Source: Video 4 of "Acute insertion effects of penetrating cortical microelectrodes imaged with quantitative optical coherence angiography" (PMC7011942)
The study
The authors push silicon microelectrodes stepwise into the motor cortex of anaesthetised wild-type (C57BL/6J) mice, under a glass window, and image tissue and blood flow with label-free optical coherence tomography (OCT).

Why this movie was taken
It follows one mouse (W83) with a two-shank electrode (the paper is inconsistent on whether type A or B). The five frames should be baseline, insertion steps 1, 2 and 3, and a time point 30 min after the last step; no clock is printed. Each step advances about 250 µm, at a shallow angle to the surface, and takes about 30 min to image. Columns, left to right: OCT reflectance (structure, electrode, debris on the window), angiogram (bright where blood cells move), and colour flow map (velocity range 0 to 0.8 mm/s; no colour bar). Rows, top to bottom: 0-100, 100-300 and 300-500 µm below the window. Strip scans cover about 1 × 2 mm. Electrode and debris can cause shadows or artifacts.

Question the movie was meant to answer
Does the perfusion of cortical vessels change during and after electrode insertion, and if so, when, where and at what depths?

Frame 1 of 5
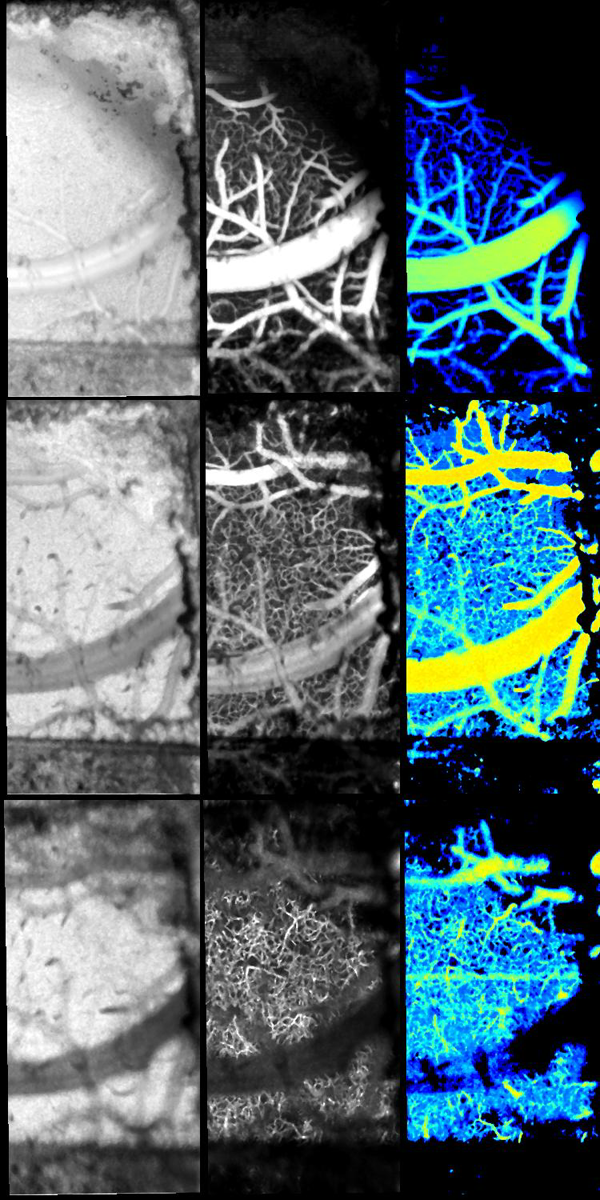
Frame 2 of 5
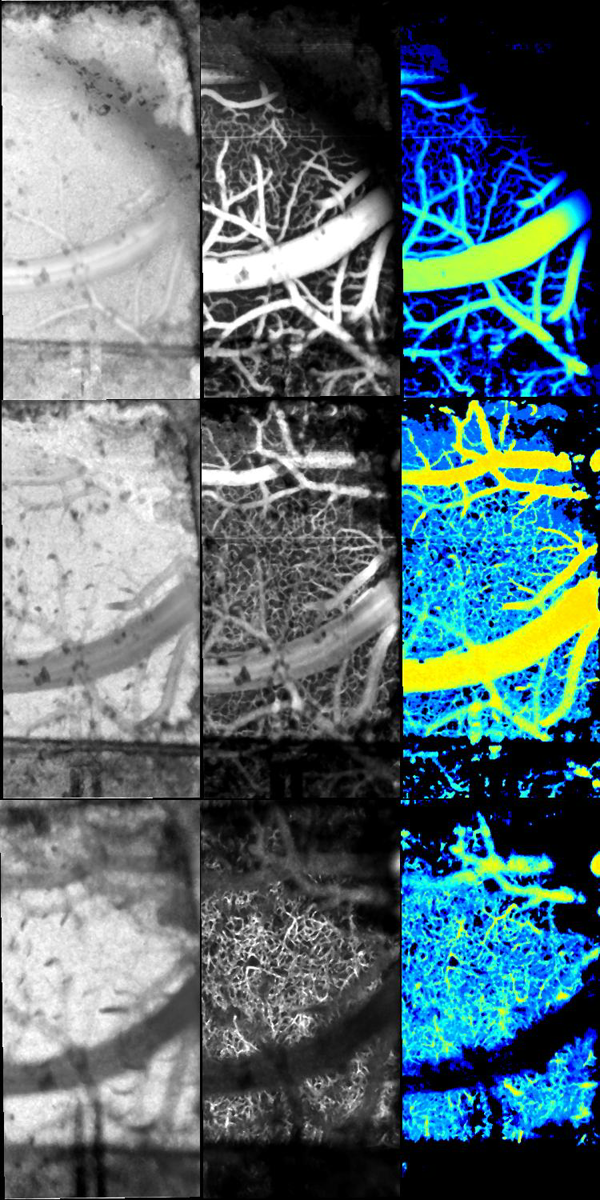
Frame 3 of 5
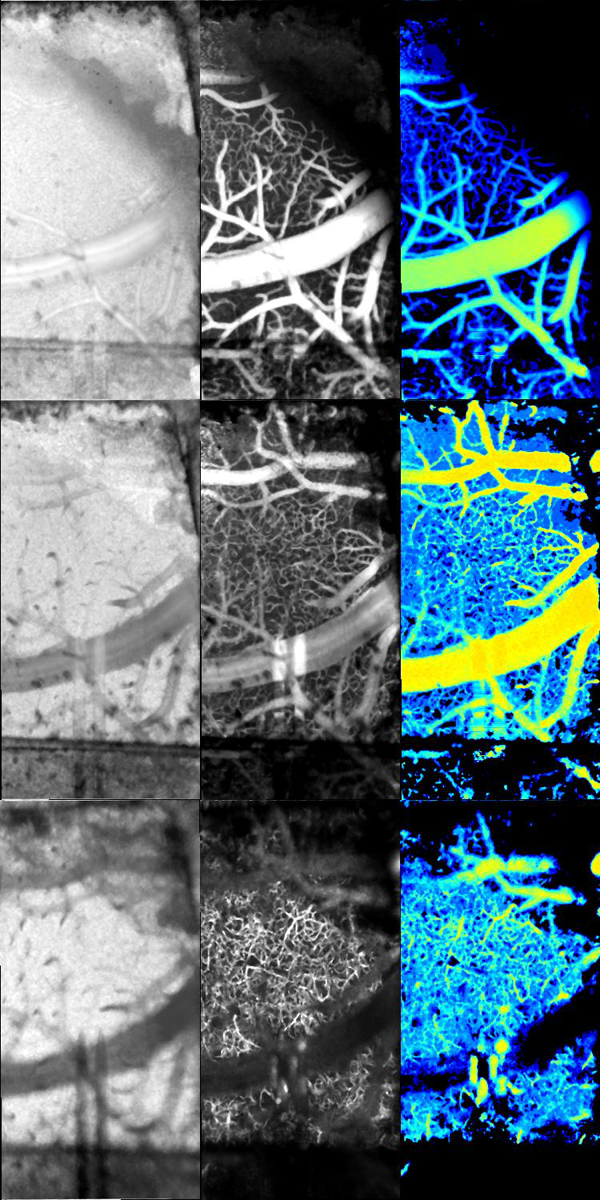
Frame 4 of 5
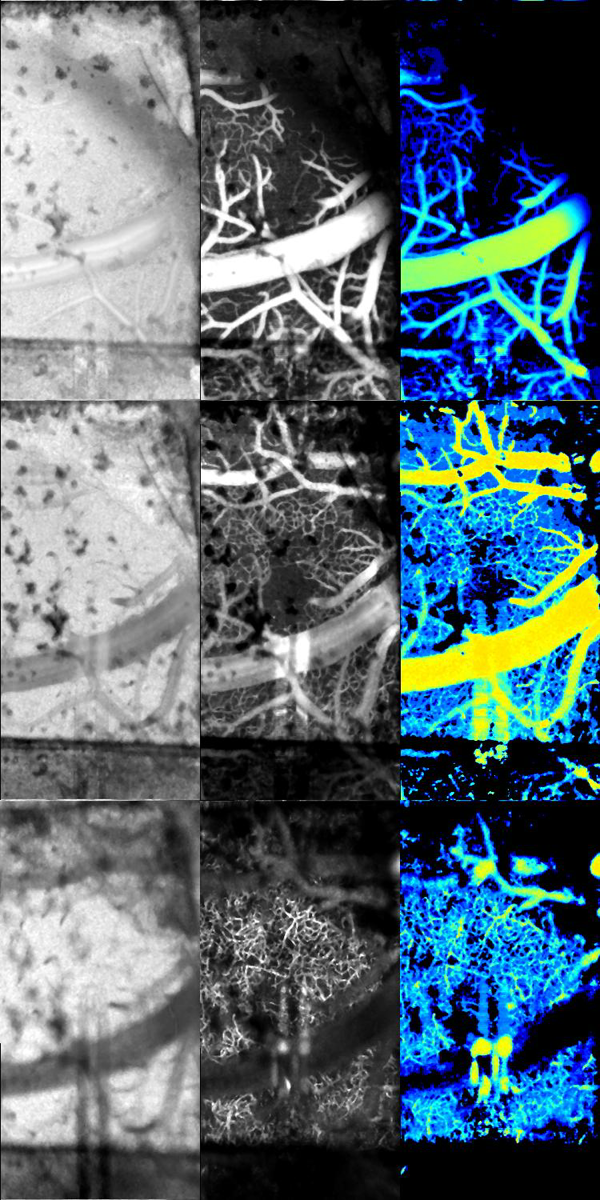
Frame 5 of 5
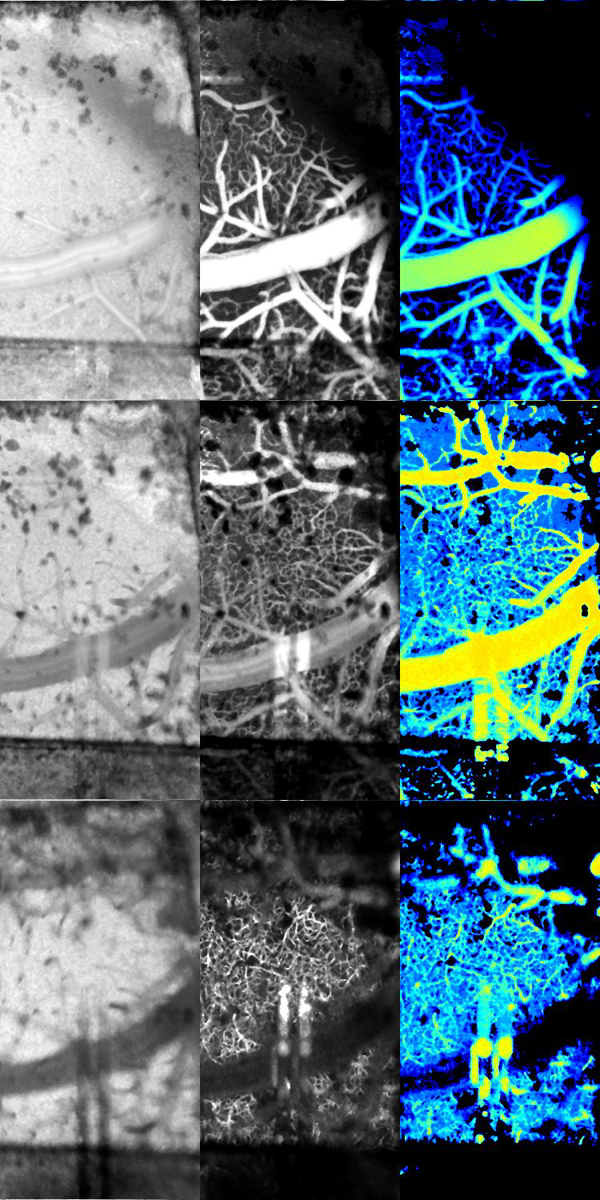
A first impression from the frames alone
Superficial perfusion fails after the third advance and returns with the shanks in place. Seen: the capillary mesh is continuous in frame 3, nearly empty in frame 4 and continuous again along much of the same layout in frame 5, while the tissue still reflects light in frame 4. The dragged fork and trunk do not visibly spring back in frame 5. Known: new vessels cannot form in about 30 min, so most of these channels survived. Inference: they stalled and reopened through viscoelastic stress relaxation, relief of spasm or clearing of a plug. A single scan straight after insertion would overstate the lasting damage.

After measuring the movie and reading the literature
Brief blood-flow gap near an inserted electrode heals
In one mouse, just after an electrode's third push into the cortex, a patch of small vessels about 0.3 by 0.5 mm over and ahead of the tips stopped showing flow, and about 30 minutes later vessels along largely the same paths were flowing again with the electrode still in place; the authors already report this.

What cannot be tested comes first: why flow stopped and what reopened it. The movie has no cross-sections, diameters, cell labels or frames between the two time points, and the event occurs in 1 of 6 movies opened, one animal.

What is seen is solid. After the third push of a two-shank electrode, a patch of superficial cortex beyond the large trunk lost nearly all visible blood movement, then regained it with the electrode in place. Vessel fraction went from 0.28 to 0.036 to 0.31 at 0-100 µm and from 0.24 to 0.025 to 0.35 at 100-300 µm, with a much smaller change below. The separately acquired flow map agrees.

Debris increased in frame 4 and overlaps a quarter to a third of the patch. In pixels clear in every frame, reflectance barely changed while the angiogram fell by 36% and 43%. Frame 2 was darker in slice 1 reflectance than frame 4 but kept its vessels. Clear pixels also dim by about a quarter at 300-500 µm, so a smaller deep loss is real, as the authors say.

The returning vessels largely follow the earlier paths. With rigid alignment fitted outside the patch, 8 of 8 measurable segments in the top layer and 3 of 4 in the second were found again, against none in frame 4. The pixel match, 88% and 73%, is about that of undamaged surround, 88% and 78%. Against this, the second layer's baseline-to-frame 5 match is at chance inside the patch, perhaps from displacement.

The patch is centred on the shanks, reaches ahead of the tips, ends at the trunk and includes a pial branch. The fork and trunk did not move back in plane, so viscoelastic relaxation has no support here, although depth was not measured. I favour local compression or occlusion of small vessels. Active constriction is the main rival: pericyte calcium rises for about ten minutes after electrode insertion elsewhere.

Two of two control movies and two of two four-shank movies lack such a patch. The other two-shank animal has a window-wide loss that eases mainly after extraction.

The source paper reports this event: text and Fig. 8 give the drop-out, recovery, depth bias and artefact check, Fig. 11(d) boxes it, and the Discussion lists candidate causes. Only the segment counts, debris-free numbers and missing recoil are added. As a discovery it scores low.

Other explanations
Active constriction by arteriole muscle or pericytes: about 27%. For: reversal with shanks in place and no in-plane recoil; pericyte calcium rises for about 10 min after electrode insertion (PMC13689752). Against: nothing in this movie tests it; diameters not resolvable.
Cell plug or clot that cleared, or microrupture: about 10%. For: the patch could be one vessel's territory; authors do not exclude microrupture. Against: no plug or bleed visible, but neither is readily detectable here.
Debris shadow, defocus or threshold: about 3% for the whole patch. For: debris increased in frame 4 and overlaps 24-33% of the area. Against: debris-free pixels, the frame 2 comparison and the stable control boxes.
Spreading depolarisation: about 3%. Against: sharply local; surround nearly normal.
Spontaneous variability: about 2%. Authors saw one vessel do this in a control, not a whole bed.

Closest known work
PMC7011942 (opened; the source): identical event, timing, depth bias, recovery and artefact check. Left over: segment counts, debris-free numbers and the absent in-plane recoil.
PMC13689752 (opened at matching passages): two-photon imaging in mice finds capillary constriction at pericytes near an inserted electrode and a calcium rise over about the first 10 min. Same: rapid, transient vascular response to insertion. Differs: no loss and return of a whole perfused patch in the passages read.
PMC12340613 (abstract only): brief capillary stalls cause rapid hypoxia; no electrode.

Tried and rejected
Debris shadow: rejected for slices 1-2; in slice 3 the two small loss components are 81% debris, yet clear pixels there also dim by about 25%, so a smaller deep loss is real. This corrects my earlier reading that the deep loss was mostly debris.
Warping bias in the path match: rerun with rigid alignment fitted outside the patch; the match held.
Global gain or threshold change: rejected, control boxes stable.
Spring-back: not seen in plane.
Tip position from slice 3 reflectance: not clean because of the trunk and debris; Fig. 8 used.
Baseline-to-frame 5 path match in slice 2: failed inside the patch, unresolved.

